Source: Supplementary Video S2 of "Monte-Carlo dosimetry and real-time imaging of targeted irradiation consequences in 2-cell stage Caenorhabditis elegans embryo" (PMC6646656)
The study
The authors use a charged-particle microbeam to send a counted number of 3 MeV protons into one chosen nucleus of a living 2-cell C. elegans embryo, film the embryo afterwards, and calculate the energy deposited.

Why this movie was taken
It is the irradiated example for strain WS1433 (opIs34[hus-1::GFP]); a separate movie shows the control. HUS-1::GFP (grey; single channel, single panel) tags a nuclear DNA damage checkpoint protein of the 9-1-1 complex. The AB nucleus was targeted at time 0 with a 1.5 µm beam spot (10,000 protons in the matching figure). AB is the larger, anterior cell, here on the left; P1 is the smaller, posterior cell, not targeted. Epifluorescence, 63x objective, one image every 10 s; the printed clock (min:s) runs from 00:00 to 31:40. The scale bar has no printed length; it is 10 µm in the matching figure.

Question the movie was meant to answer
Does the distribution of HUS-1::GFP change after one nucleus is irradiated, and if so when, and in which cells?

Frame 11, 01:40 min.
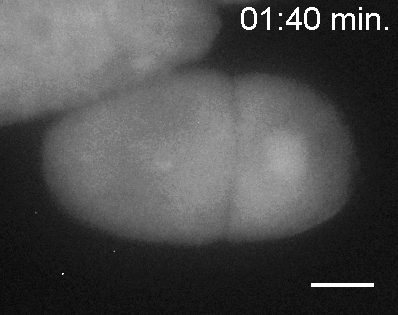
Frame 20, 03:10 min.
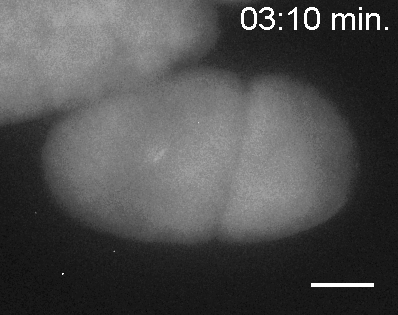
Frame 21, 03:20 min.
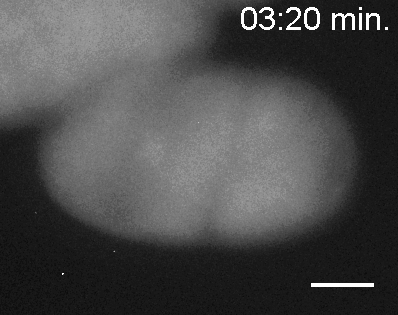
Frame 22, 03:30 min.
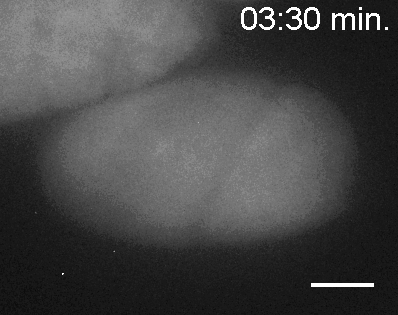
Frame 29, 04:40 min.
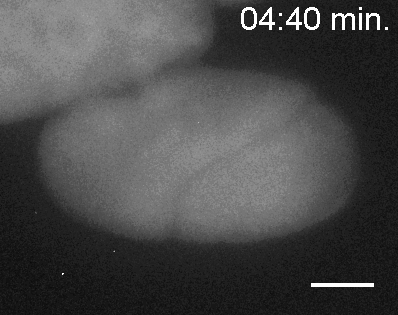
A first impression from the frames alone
HUS-1 stays on one chromatin site through an apparently unarrested mitosis and is drawn out along the division axis. Seen: a brighter patch is present in AB by 00:50. It outlives loss of the soluble pool at 01:20, becomes a short bar at 03:10, then lengthens to a dim streak by 04:10. Two weak, unequal signals remain in the two halves of AB, and ABa's has a tail pointing at the cleft at 05:20-05:40. Known: 9-1-1 loading is usually tied to resected DNA or stalled forks, and many damage responses are damped in mitosis. Inference: the clamp loaded on condensing chromatin within a minute, was not stripped at mitotic entry, and was inherited on stretched chromatin. C. elegans chromosomes are holocentric, so broken fragments can keep spindle attachment. Stretching therefore suggests joined or entangled chromatin rather than fragments lost for lack of a centromere. Focus swings at 03:20-03:30 limit certainty.

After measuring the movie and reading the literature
Damage marker stays on dividing chromosomes and stretches
In the one worm embryo filmed, a DNA-damage protein stayed as a bright spot on the chromosomes of a proton-hit cell as it began to divide and then lengthened into a streak along the division direction, perhaps because the damaged chromosomes could not come apart cleanly.

Two limits come first. This is one irradiated HUS-1 embryo (1 of 1) with no DNA marker, and the focus could not be followed into the daughters: no distinct spot is visible in frames 36-43.

The irradiated AB cell enters mitosis soon after the movie starts. As its free nuclear HUS-1 disappears, a bright spot remains. There is no spot in frames 1-5, a patch at frame 6, and a compact focus 5-9 noise units above background in 13 of 13 frames from 8 to 20. The one unirradiated HUS-1 control shows nothing comparable in AB. The first reader called it one site; a weaker second spot is visible in several frames.

The focus then lengthens, from 1.4-2.6 um in frames 8-18 to 3.5-3.9 um in frames 23-25, while its width stays at 1.5-1.9 um. Frames 26-28 give 3.3-4.5 um but approach background. The direction, 32-36 degrees, fits the line joining the later faint signals. Refocusing at frames 21-22 interrupts the sequence, but the defocused frame is nearly round, not narrow. Integrated signal varies too much to show conservation.

Faint signals in the AB halves at frames 30-35, including the ABa tail, are not separable from cytoplasmic texture. Foci return around frame 44-46. Release and reloading is as open as continuous retention.

Why the lengthening? In the irradiated H2B movie the AB chromatin opens as a V, stays joined and becomes a slanted smear; the PCN-1 movie shows a thread. The paper counts bridges in 5/5 H2B embryos. I infer that HUS-1-bearing chromatin was caught in a bridge. Daughter foci support this only partly: the brightest ABp focus faces ABa, but ABp has another and ABa shows no preference. Two sister foci blurred together remain possible. Holocentric attachment is untested.

'Within a minute' depends on the clock: Fig. 4 panels appear labelled about one minute later than matching movie frames. 'Unarrested' holds in that AB divides, but its daughter nuclei appear late relative to P1's (by eye).

The source paper already arrows the mitotic focus, says foci were maintained through division and reports the bridges. Fig. S2 images could not be displayed. What seems left is the lengthening and its alignment. Damage factors on mitotic chromosomes are known in human cells. This is a modest extension of a reported result.

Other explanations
(a) Two sister foci separating and blurring into a bar, no physical bridge, about 18%. For: two spots existed earlier and two weak signals follow. Against: a continuous streak over frames 23-25, and bridges in all irradiated H2B embryos. Needs a DNA channel. 
(b) Defocus or projection as the full cause, about 10%. For: refocus at frames 21-22; weak signal in 26-28. Against: defocused frame 21 is nearly round (3.95 x 2.99 um) while frames 23-25 are narrow and long; no frame-difference spike between 24 and 29. 
(c) General HUS-1 coating of a plate seen edge-on, about 3%. Against: control AB shows none, and a plate should lie across the spindle. 
(d) Not exclusive: release in late anaphase and fresh loading in daughters, about as likely (50%) as continuous retention. For: gap in frames 36-43, and later foci grow brighter. 
(e) Holocentric attachment of broken fragments: compatible, not tested.

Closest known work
PMC6646656 (opened): same experiment; reports the mitotic focus, its maintenance, daughter foci and, in other strains, bridges. Left as new: only the lengthening and its alignment with the division direction, from one embryo. 
PMC9288427 (opened, passages): radiation-induced TOPBP1/CIP2A filaments on human mitotic chromosomes; same theme of damage factors on mitotic chromosomes; differs in protein and species, and the passages read do not describe anaphase stretching. 
PMC3285610 (opened, passages): irradiated lem-3 C. elegans embryos show anaphase bridges; states early embryos do not arrest after damage; no HUS-1 imaging in passages read. 
PMC5820297 (search summary only): LEM-3 resolves bridges at the midbody in C. elegans embryos. 
PMC3280967 (search summary only): yeast nondisjunction leads to breakage and checkpoint activation in G2.

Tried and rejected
Gain-2 views saturated; replaced by band-pass montages. Threshold-based lengths merged with background; replaced by Gaussian fits. The main-movie AB nuclear-contrast curve was contaminated by the focus, so no timing was taken from it. 'Unarrested' was judged by eye only: AB divides, but EMS/P2 nuclei become visible (about frames 39-41) no later than the AB daughters, whereas in S1 AB daughters come first; one embryo each, so a delay is only hinted at. Bar angle at frames 19-20 is inconsistent (9-23 deg by fit, about 45 by filter), so the stretch claim rests on frames 23-25. Signal conservation and bridge-end placement of both daughter foci were tested and not supported.

